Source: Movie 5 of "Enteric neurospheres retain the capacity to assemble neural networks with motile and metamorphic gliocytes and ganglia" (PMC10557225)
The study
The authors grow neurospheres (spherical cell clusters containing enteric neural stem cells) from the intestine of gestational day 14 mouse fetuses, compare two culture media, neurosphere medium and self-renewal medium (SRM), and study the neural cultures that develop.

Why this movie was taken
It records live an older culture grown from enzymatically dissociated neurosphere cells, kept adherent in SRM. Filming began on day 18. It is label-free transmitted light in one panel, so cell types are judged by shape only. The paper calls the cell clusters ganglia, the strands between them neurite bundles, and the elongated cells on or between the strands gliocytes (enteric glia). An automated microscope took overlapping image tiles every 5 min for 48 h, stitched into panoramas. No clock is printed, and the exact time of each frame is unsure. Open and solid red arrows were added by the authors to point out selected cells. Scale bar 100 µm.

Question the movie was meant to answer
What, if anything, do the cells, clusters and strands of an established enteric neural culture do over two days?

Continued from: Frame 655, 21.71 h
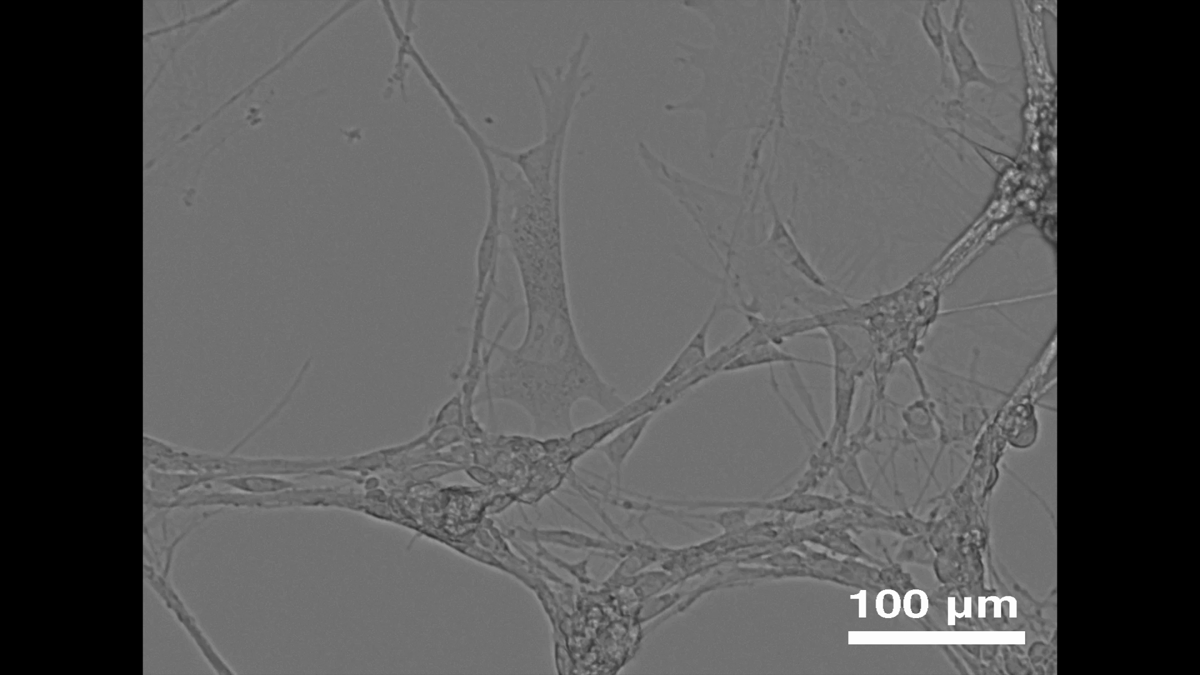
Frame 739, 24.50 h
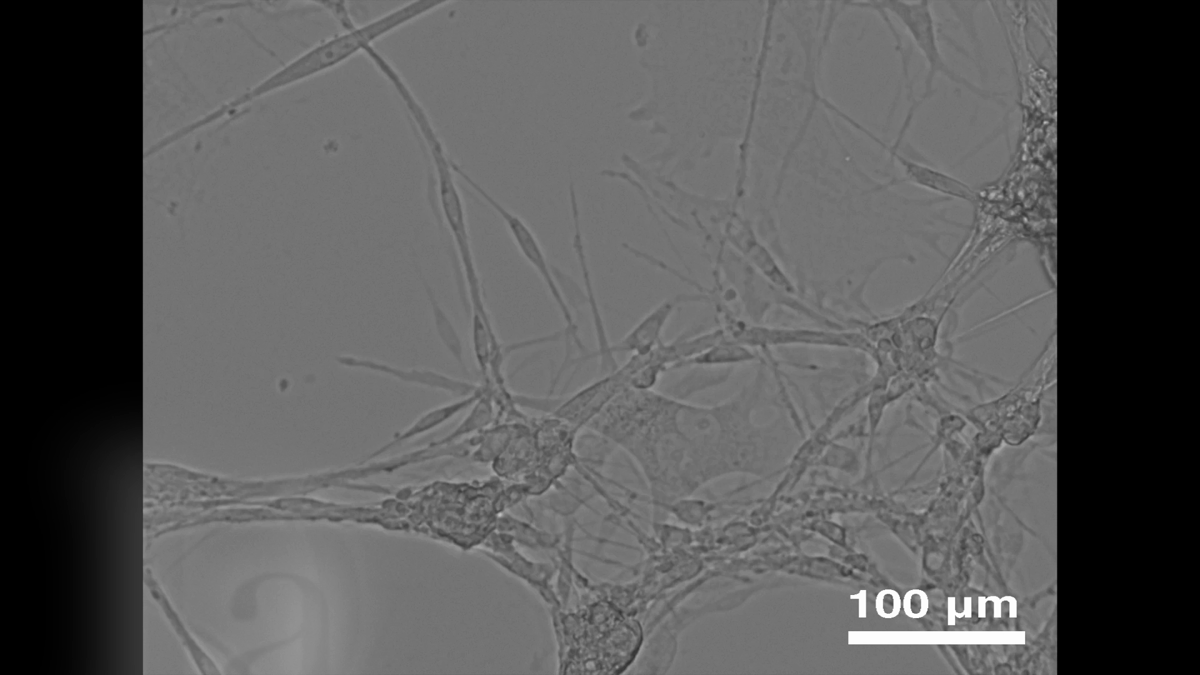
The flat, probably fibroblast- or smooth-muscle-like cell leaves the tall strand and squeezes past the thick bundle beside the central ganglion. Its rear narrows first, a lamella appears in the central gap by about 22.9 h, and by 24.5 h both nuclei have followed, nearly 100 µm from their start, leaving a thin tail that is retracting. The bundle stays connected, so the cell probably slips beneath it, with front protrusion and rear contraction driving the move.

Its departure leaves the open-arrowed gliocyte as a spindle tethered to the strand. The strand's bow roughly halves by 24.5 h while that tether persists, so both cells may have pulled on it.

Near the base of the tall strand, probably gliocytes send out processes, one about 80 µm long. The lone process left above the horizontal bundle beads and shrinks from its base toward its tip, ending as a small dark body by 23.9 h, as a severed fragment would rather than a process being retracted by its cell. A large spindle cell enters across the top of the strand. From about 24.4 h faint outlines from the Day 2 clip overlap the picture and are not new cells. No division is visible.

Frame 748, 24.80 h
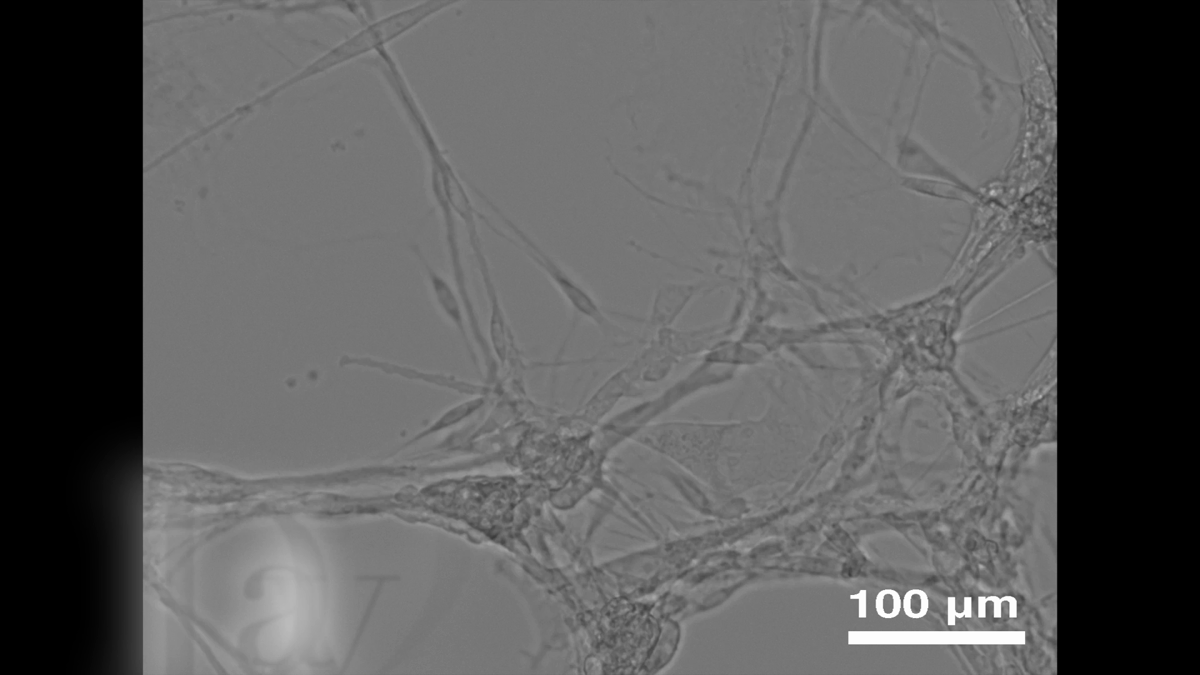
The tethered gliocyte keeps moving away from the tall strand without letting go of it. Its sharply outlined spindle travels about 40 µm farther, mostly early on, and its tether lengthens to roughly 70 µm without breaking, so the process is either growing or being drawn out under tension; shape alone cannot separate these.

Little else here can be read as change, because the Day 1 clip is dissolving into the Day 2 clip and two moments overlap. The tall strand and the thick bundle each appear as two cords, a spindle appears across the strand, and a triangular cell appears beside the spindle near the large ganglion. Each of these outlines gains contrast where it stands while its Day 1 counterpart fades, so they are not strands splitting, cells arriving or a division.

Both overlapping pictures keep the same ganglia, the same main bundles and a gliocyte tethered to the tall strand. The coarsened layout therefore carries over from one day to the next, and probably little time is missing between them. Because the frame timing is uncertain and the dissolve is in progress, these speeds are unreliable.

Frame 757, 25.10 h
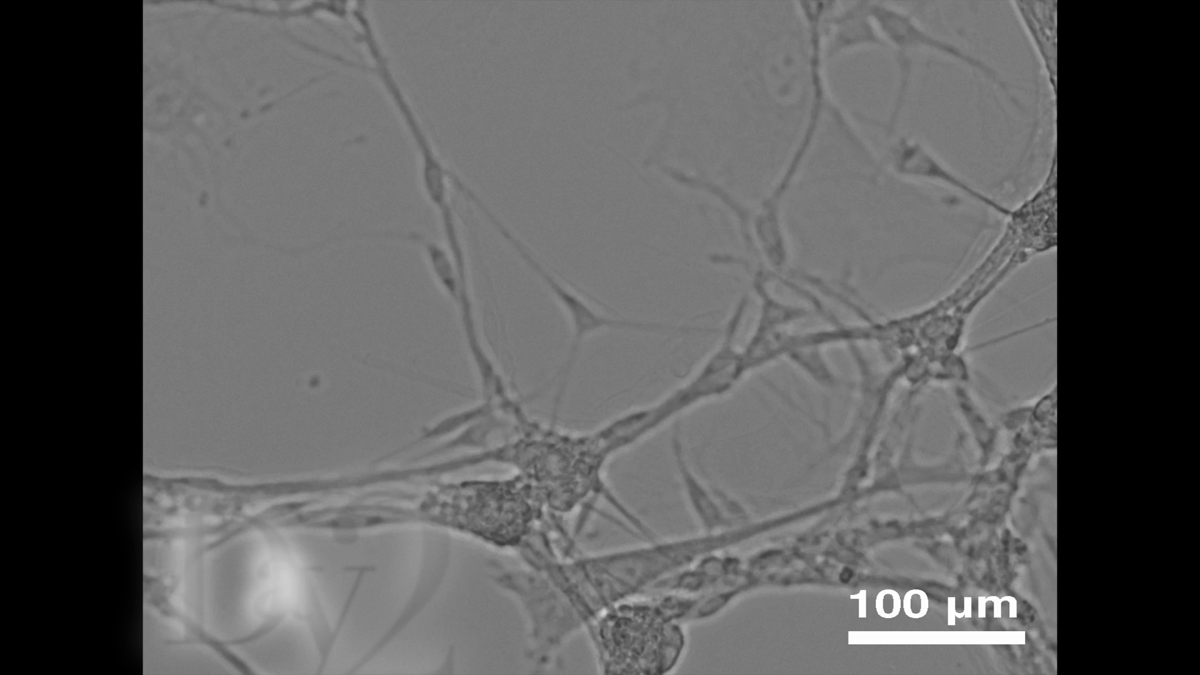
The tethered gliocyte is now braced across the gap between the bundles by three fine arms: the old tether to the tall strand, one toward the thick bundle and one toward the central ganglion. Its triangular body strengthens at a fixed place from about 24.6 h while the Day 1 spindle fades, so it was already braced when the Day 2 clip began and the step from one main anchor to three was not itself filmed. Its place and tether match so closely that it is probably the same cell. Straight arms meeting at a small body suggest balanced tension, probably with the newer two still exploring for grip.

The doubled cords and the long process at the base of the tall strand fade without moving as Day 1 leaves the picture, so none of them shows a strand merging or a process retracting.

Within the loop below the thick bundle, an oblique spindle turns upright and broadens at its base, probably re-anchoring, although fading Day 1 outlines make this uncertain. Ganglia stay connected and no division is visible.

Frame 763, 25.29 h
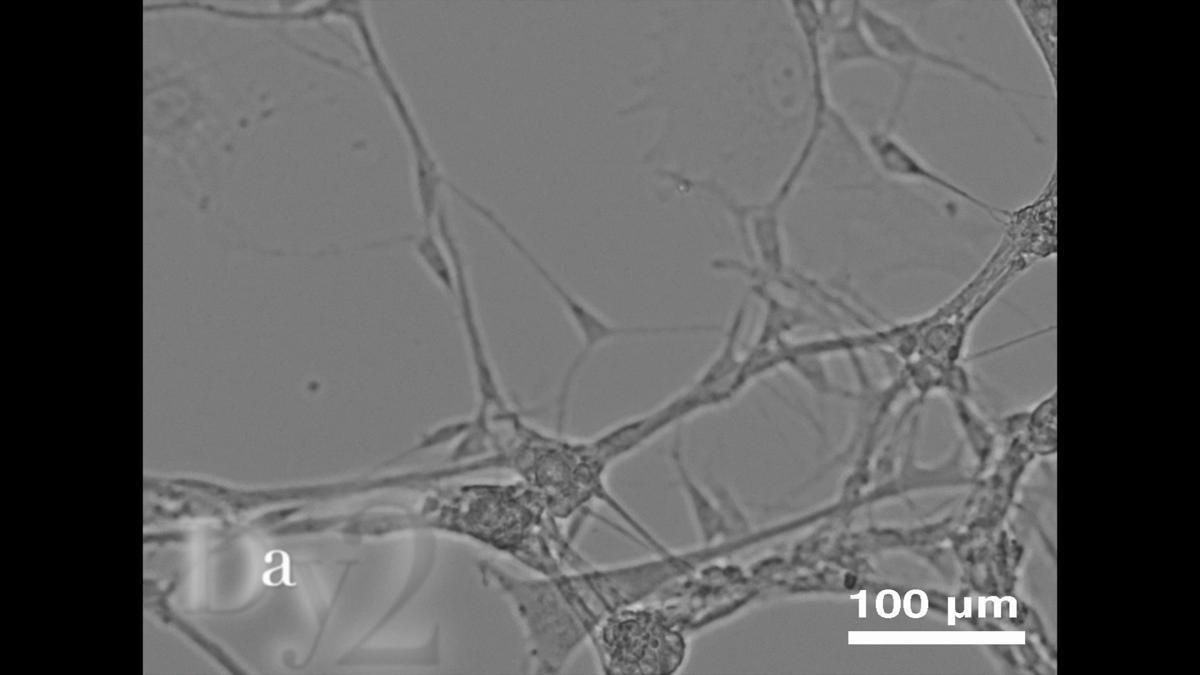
The gliocytes keep renegotiating their tension while the ganglia and bundles hold. The braced gliocyte shifts only about 5 µm away from the tall strand, and its arm to the central ganglion, nearly straight before, bows into a curve while the other two stay straight. This arm has probably slackened, so the three pulls are no longer balanced, but it stays attached.

Near the large ganglion, the leashed gliocyte narrows from a triangle to a spindle as its body moves roughly 10 µm outward. Its free end now meets, or nearly meets, a fine process from the strand that the elongated bipolar cell had climbed, so it may be gaining a second anchor. Above it, a spindle cell sends its process some 20 µm farther toward the large ganglion's strand and forks at the tip, as in exploratory growth; the last of the dissolve may exaggerate this. Along the tall strand, one gliocyte flattens against it. No division is visible.

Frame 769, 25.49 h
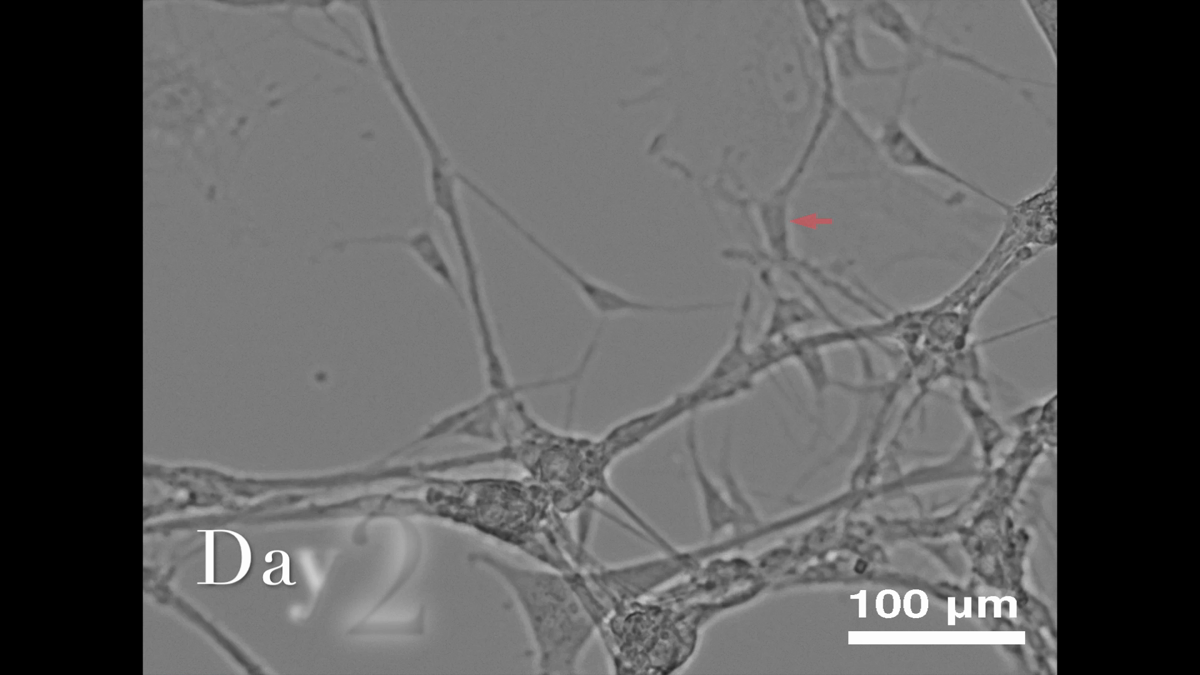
The braced gliocyte loses its third anchor and falls back into line with the other two. Its arm to the central ganglion, bowed and slack at 25.29 h, is still joined at 25.36 h but separated from the body by 25.46 h. The body then sits about 10 µm farther from the ganglion, stretched into a spindle between its tall-strand and thick-bundle arms, as expected once that pull is released.

The lost arm does not retract into the cell. Its free piece stays standing, kinked where it meets a process reaching some 45 µm from the base of the tall strand. It may therefore have been a ganglion neurite that had gripped the gliocyte, or a gliocyte process that broke; the crossing process may have tugged it loose.

Across the tall strand, the gliocyte that had flattened peels its upper end about 10 µm away, its lower tail still attached, while its long outward process appears to shorten. The solid-arrowed cell, now on the strand that the elongated bipolar cell had climbed, barely moves. Ganglia and main bundles hold, and no division is visible.

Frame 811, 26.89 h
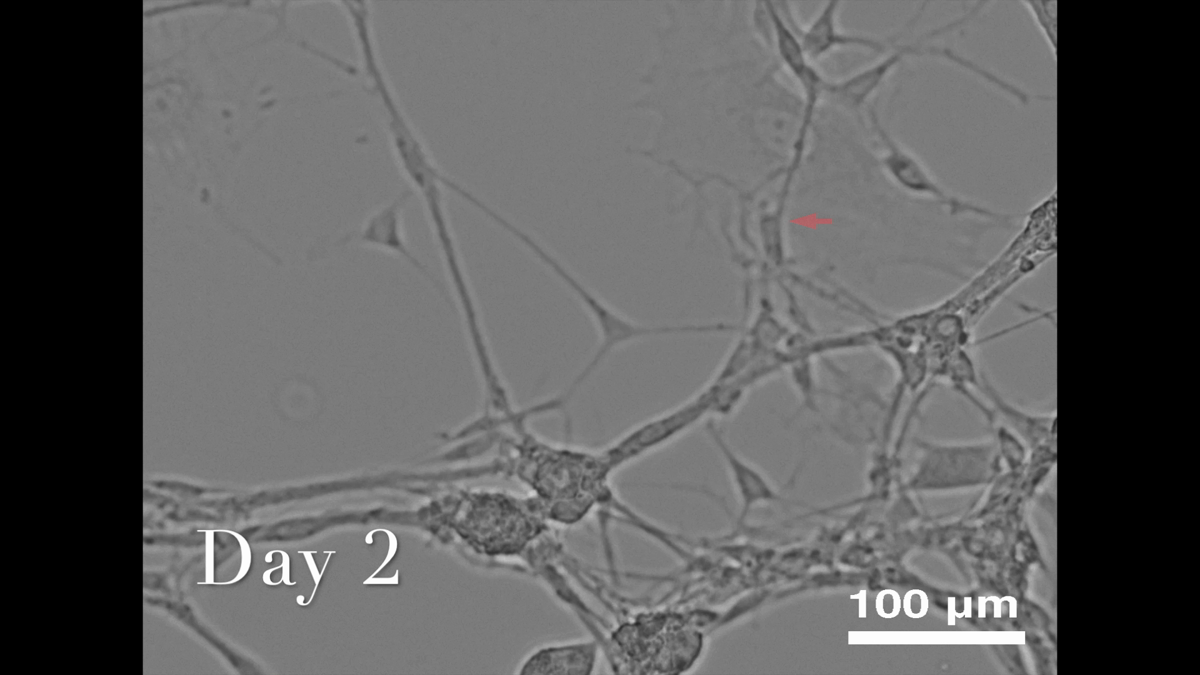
The network's tension is being rebalanced by one large failure and one regained grip. Beside the lowest ganglion, a broad, flat, probably fibroblast- or smooth-muscle-like sheet runs into a taut strap crossing the lower loop. From about 26.2 h the strap thickens into a spindle that parts from the sheet and slides some 60 µm along its own line within about 0.3 h, ending by 26.89 h as a short, thick cell at the far side. The sheet collapses by about 26.5 h into a compact, dense body at the ganglion. Such abrupt recoil suggests stored actomyosin tension released when contact fails. Two cells probably parted; one cell tearing is less likely but possible, and no mitotic rounding preceded it, arguing against division. The ganglia and main bundles survive, so the strap was not essential to them.

The braced gliocyte recovers its third anchor by about 26.3 h, so the earlier loss was temporary. Its arm meets the process from the base of the tall strand, and its body becomes triangular and is drawn roughly 10 µm back toward the central ganglion.

Across the tall strand, the peeling gliocyte moves farther out and retracts most of its outward process, keeping its tail.

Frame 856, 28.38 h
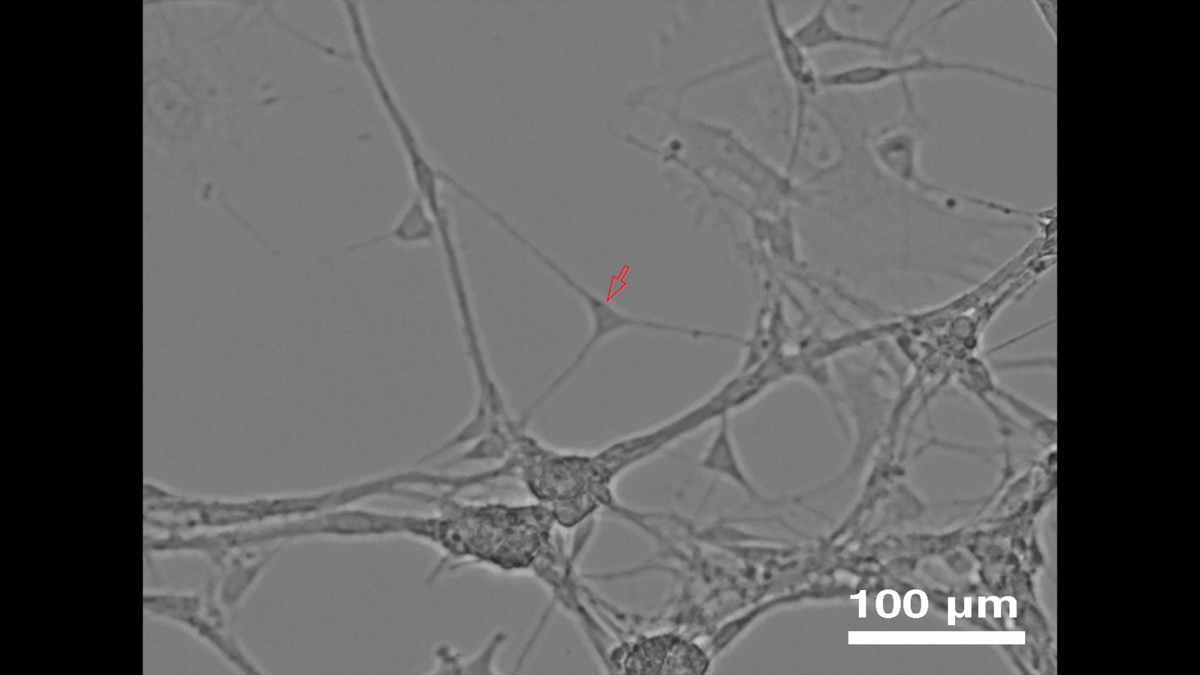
Gliocytes can come back to strands they seemed to be leaving. The cell across the tall strand, which had been peeling outward, drifts back through this interval: by 28.38 h its body lies against the strand, roughly 15 µm closer, with a process still pointing into the gap. Its earlier departure was therefore an excursion.

The arrowed, braced gliocyte keeps all three anchors and moves only about 5 µm. The crossing process from the base of the tall strand disappears by 27.39 h, yet the third arm ends up running straight to that base beside the central ganglion, so the cell has probably transferred its grip. In the lower loop, another gliocyte backs toward the thick bundle and hangs from it as a triangle.

Flat, probably fibroblast- or smooth-muscle-like cells rearrange faster: one spreads beside the strand that the elongated bipolar cell had climbed from 27.88 h, while the short, thick remnant of the strap thins into a sheet by about 27.2 h and then can no longer be made out, so it probably respread. The two parallel bundles left of the ganglia draw closer, suggesting partial zippering. No division is visible.

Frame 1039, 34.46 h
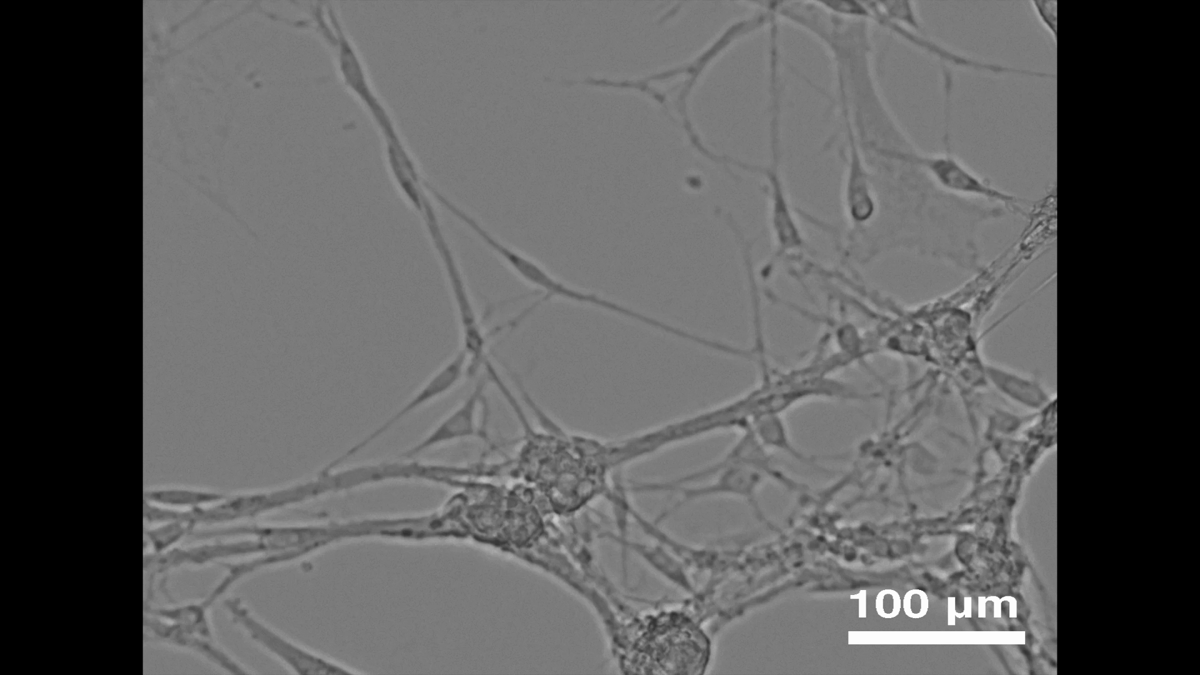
The network re-routes its tension around the foot of the tall strand, and the ganglia stay linked. Spindle and triangular gliocytes there spread apart, so the strand now splays into several branches about 50 µm above the central ganglion; side tension probably peels the adherent processes apart. The braced gliocyte is drawn toward this foot until about 33.5 h, and its third arm shifts up the strand. The body then slides back along its tether, becoming a spindle by 34.46 h, with that arm reduced to a faint remnant.

The gliocyte that returned to the tall strand merges into it by 30.4 h. In the lower loop, another ventures some 40 µm out, grips, then reels back to the thick bundle by 33.5 h. The strand below the thick-bundle cluster condenses into a small knot by 32.4 h, then frays, so coarsening is locally reversible. The left bundles separate again, so their zippering did not last.

Near the bipolar cell's strand, a flat cell blebs strongly from 28.7 h and by 29.2 h has become two touching bodies, one round and dense, parted by a bright cleft. This resembles a late division, but the round body shrinks away by 29.9 h as the other enlarges, so no daughter pair lasts. One contracting cell, engulfment or failed cytokinesis are possible.

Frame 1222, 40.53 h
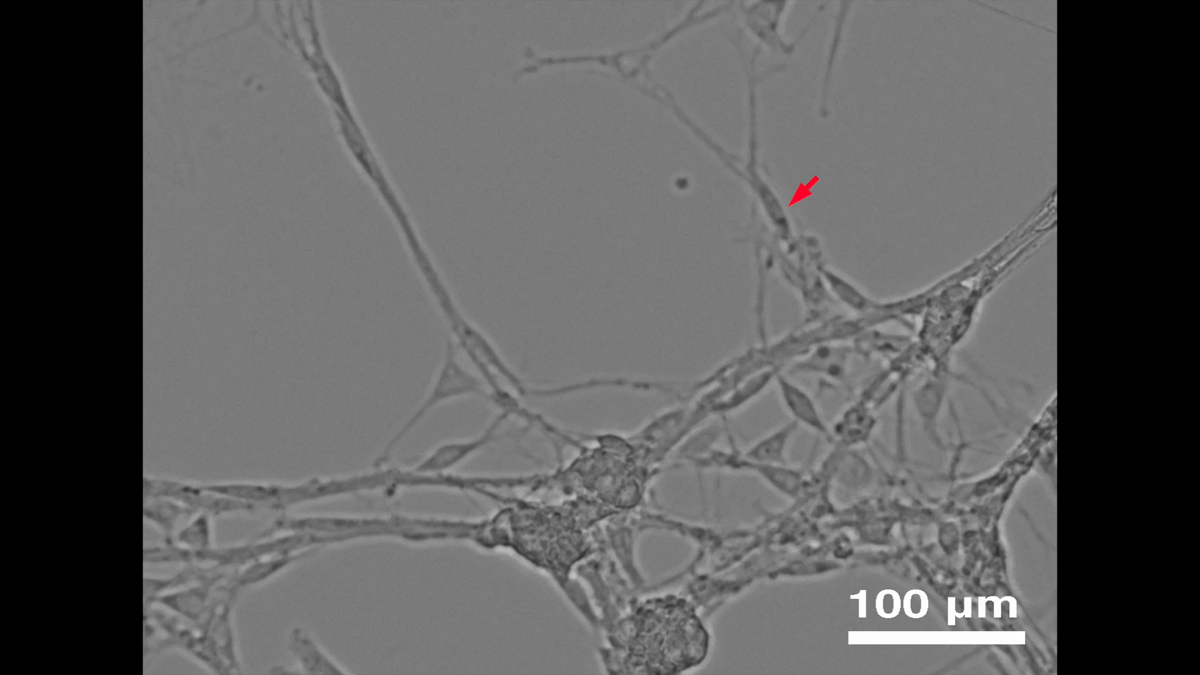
The network tightens again: gliocytes return to strands, while ganglia are drawn together. The formerly braced gliocyte climbs its tether, lies close alongside the tall strand by about 37 h and has merged with it by about 39 h. Its far process leaves its old grip and ends up curving to the thick bundle nearer the central ganglion. The splayed foot of the tall strand closes into one cord by 40.53 h, so its peeling apart was temporary.

The central ganglion and its neighbour move together roughly 25 µm toward the lowest ganglion, consistent with traction through the bundles. The thick-bundle cluster, loose since 16.7 h, tightens into a compact, rounded ganglion by about 38 h. Below it, the frayed strand recondenses around a small knot, and a triangular gliocyte stretches into a spindle between that strand and the thick bundle.

The arrowed gliocyte broadens, then narrows by 38.5 h in line with two converging processes. Beyond it, flat, probably fibroblast- or smooth-muscle-like sheets withdraw, leaving the gap nearly empty. A spindle with two dark ends beneath the thick bundle shortens to two dark spots by 40.53 h; it could be dying or dividing, but no daughter cells are resolved.

